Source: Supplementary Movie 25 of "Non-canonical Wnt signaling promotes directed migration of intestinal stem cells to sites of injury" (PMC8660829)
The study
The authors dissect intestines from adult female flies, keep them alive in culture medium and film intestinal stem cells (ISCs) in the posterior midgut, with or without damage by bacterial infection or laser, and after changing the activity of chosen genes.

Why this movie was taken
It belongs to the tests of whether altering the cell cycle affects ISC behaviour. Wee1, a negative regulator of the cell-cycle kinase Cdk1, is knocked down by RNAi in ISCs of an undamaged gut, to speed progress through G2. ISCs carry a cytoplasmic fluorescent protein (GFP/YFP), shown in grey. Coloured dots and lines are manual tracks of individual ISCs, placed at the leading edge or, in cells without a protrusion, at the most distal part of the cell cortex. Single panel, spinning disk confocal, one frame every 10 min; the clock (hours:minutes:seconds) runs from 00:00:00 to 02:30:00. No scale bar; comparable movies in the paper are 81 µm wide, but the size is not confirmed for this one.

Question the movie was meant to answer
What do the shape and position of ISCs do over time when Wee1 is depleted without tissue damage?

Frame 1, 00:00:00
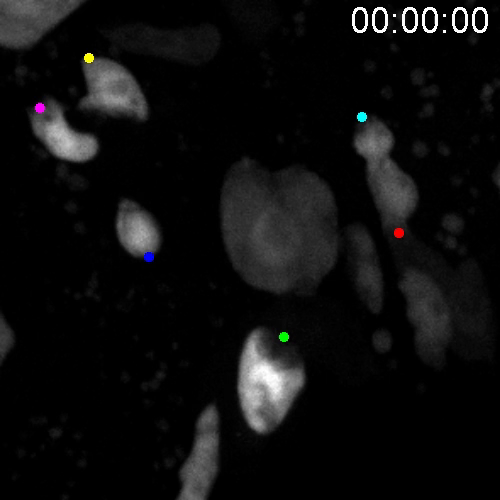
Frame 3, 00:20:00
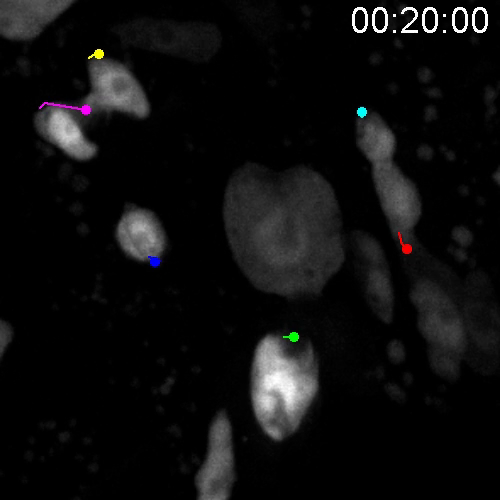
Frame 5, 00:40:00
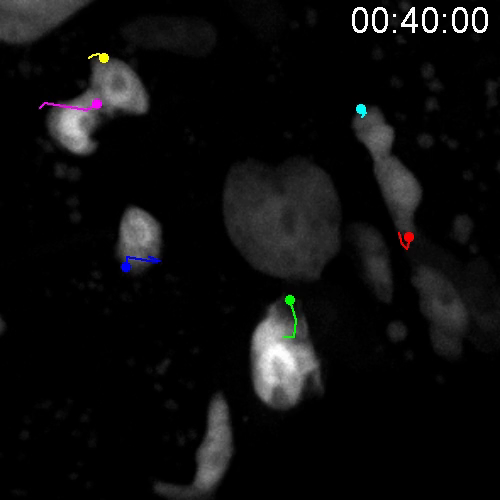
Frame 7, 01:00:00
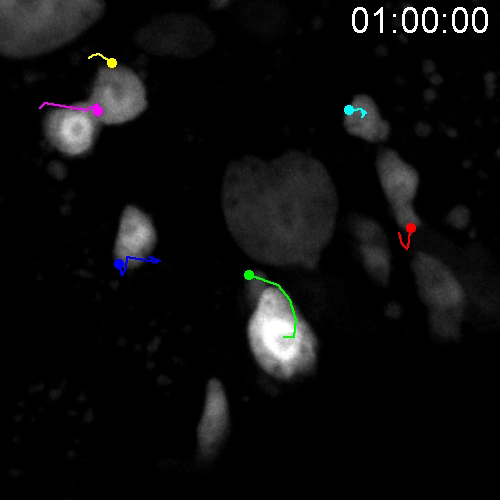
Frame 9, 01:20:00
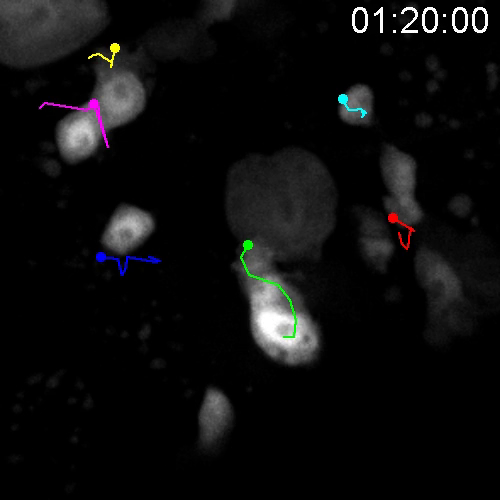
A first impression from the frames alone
Wee1-depleted ISCs remodel continuously and several migrate in an uninjured gut, with no visible mitosis. Seen: every tracked cell repeatedly changes its edges. The strongly labelled cell, the oval cell, both members of the parted pair and probably the former crescent cell shift their bodies beyond the tissue drift, while dark interphase-like nuclei stay visible and no cell divides. Established: undamaged ISCs are generally rather static, and Wee1 loss should ease entry into mitosis. Inference: releasing Cdk1 restraint may switch on motility during interphase, before or without division, perhaps because Cdk1 also acts on adhesion or the cytoskeleton. Ex vivo stress could do the same.

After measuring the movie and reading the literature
Wee1 loss makes uninjured gut stem cells move
In one filmed uninjured fly gut with less of the cell-cycle brake Wee1, five of six tracked stem cells measurably shifted by several micrometres, which is the result the authors themselves filmed, counted and published.

What cannot be tested comes first. The movie has no cell-cycle marker, no Cdk1 readout, no rescue and no second Wee1 RNAi gut. It can show whether cells move, but not why or at what stage.

They do move. Intestinal stem cells in an undamaged fly gut normally stay put, and the paper's mock tracks cluster near the origin. Here the strongly labelled cell advances toward an enterocyte behind a ruffling front, the oval cell elongates and travels down the field, and the upper member of the right-hand chain detaches and goes left. The tissue itself stretches by up to about 4 µm, differently on the two sides, so I compared cells with nearby background puncta. Five of six then shift 18, 11, 9, 8.5 and 5 µm, stable across thresholds. Three are secure (green, blue, cyan); magenta overlaps its neighbour and red has no visible nucleus. The sixth, yellow, shifts about 5 µm by eye only.

Some measurements speak against a clean contrast. One of five objects in infected guts overexpressing Wee1 reaches 2-4 µm, and one of four mock bodies reaches 3.2 µm without drift correction. Shape change alone separates the conditions poorly. This field also shows a larger migrating share than the paper's own mean, so it is a strong example.

The absence of mitosis is only partly confirmed. Four of six cells show a dark nucleus in most frames and no daughters. The joined right-hand pair shows no nucleus and may be parting sisters. Published imaging gives 43 minutes per mitosis and a live index of 0.28%; six cells over 150 minutes should therefore give about 0.06 mitoses. Seeing none says almost nothing.

The source paper already reports the finding. It states that depleting Wee1 was sufficient to induce migration in undamaged tissue, cites this movie, shows this field in Fig. 6B and plots 5 flies from 2 experiments: about 80% of cells with protrusions and 40% migrating, against about 17% and 6%. Controls were reused from Fig. 1B, and only one Wee1 RNAi line is listed. Its Discussion already points to adhesion signalling by cell-cycle kinases.

The mechanism stays open. CDK1 organises adhesion in interphase, but in HeLa cells Wee1 inhibition in G2 enlarged adhesions, so simple loosening does not follow. Long Wee1 loss could also stress the cells and trigger the regenerative programme indirectly. I conclude: movement confirmed in 5 of 6 cells of one gut, missing mitoses uninformative, cause as published, route untested.

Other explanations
1. Tissue drift or focus change. For: drift is non-rigid, up to about 4 µm, and one untracked cell leaves focus. Against: 5 of 6 cells shift 5-19 µm relative to nearby puncta, in different directions. About 0.05 as main cause; it limits yellow and red.
2. Ex vivo stress or preparation damage. For: one gut, no injury readout. Against: ex vivo mock and undamaged guts barely move; 5 flies in the plot. About 0.08.
3. Indirect effect of four days of Wee1 loss (DNA damage, early mitosis, daughter loss, then a regenerative Wnt response). For: established biology only, nothing measured. Against: nothing measured. About 0.35 as the route; compatible with the causal result.
4. Separation after division, for cyan/red only (2 of 6). For: joined at frame 1, no nucleus resolved. Against: cyan moves a further 8.5 µm from frame 8, after parting. About 0.2 as origin of the pair.
5. RNAi off-target effect. For: one line found. Against: overexpression gives the opposite phenotype. About 0.07.

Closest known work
PMC8660829 (opened, source, nearest): same movie, same finding, quantified. Left as new: only the remark that no division is visible among the moving cells, which is unresolved in 2 of 6 and uninformative.
PMC6122981 (opened): CDK1 controls adhesion complexes in interphase; in HeLa, Wee1 inhibition in G2 increases adhesion area. Same kinase link; different cells and readout.
PMC12301658 (opened; Wee1 and Drosophila gave no match; abstract read): CDK1 with its cyclins in migration of cancer and non-transformed cells; not ISCs.
PMC6277200 (opened): adult midgut mitosis 43 ± 11 min, live mitotic index 0.28%; no Wee1 test.
PMC7617330 (abstract only): E-cadherin tension controls Wee1-Cdk1 in epithelia, the reverse direction.

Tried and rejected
Whole-image registration: biased by moving bright cells. Dot detection in the Arp3 RNAi movie: implausible jumps over 100 µm, so only body masks were used, where one of the longer-followed objects moved 4.5 µm with an abrupt mask change. Global drift replaced by left and right halves because the tissue deforms. Enterocyte area as reference: mask shrank from 10,084 to 3,460 px. By-eye nuclear shifts replaced by a threshold series for all cells but yellow. An earlier whole-movie estimate for cyan (12 µm) is replaced by 8.5 µm from frame 8, when it is separate. Shape overlap: weak discriminator.

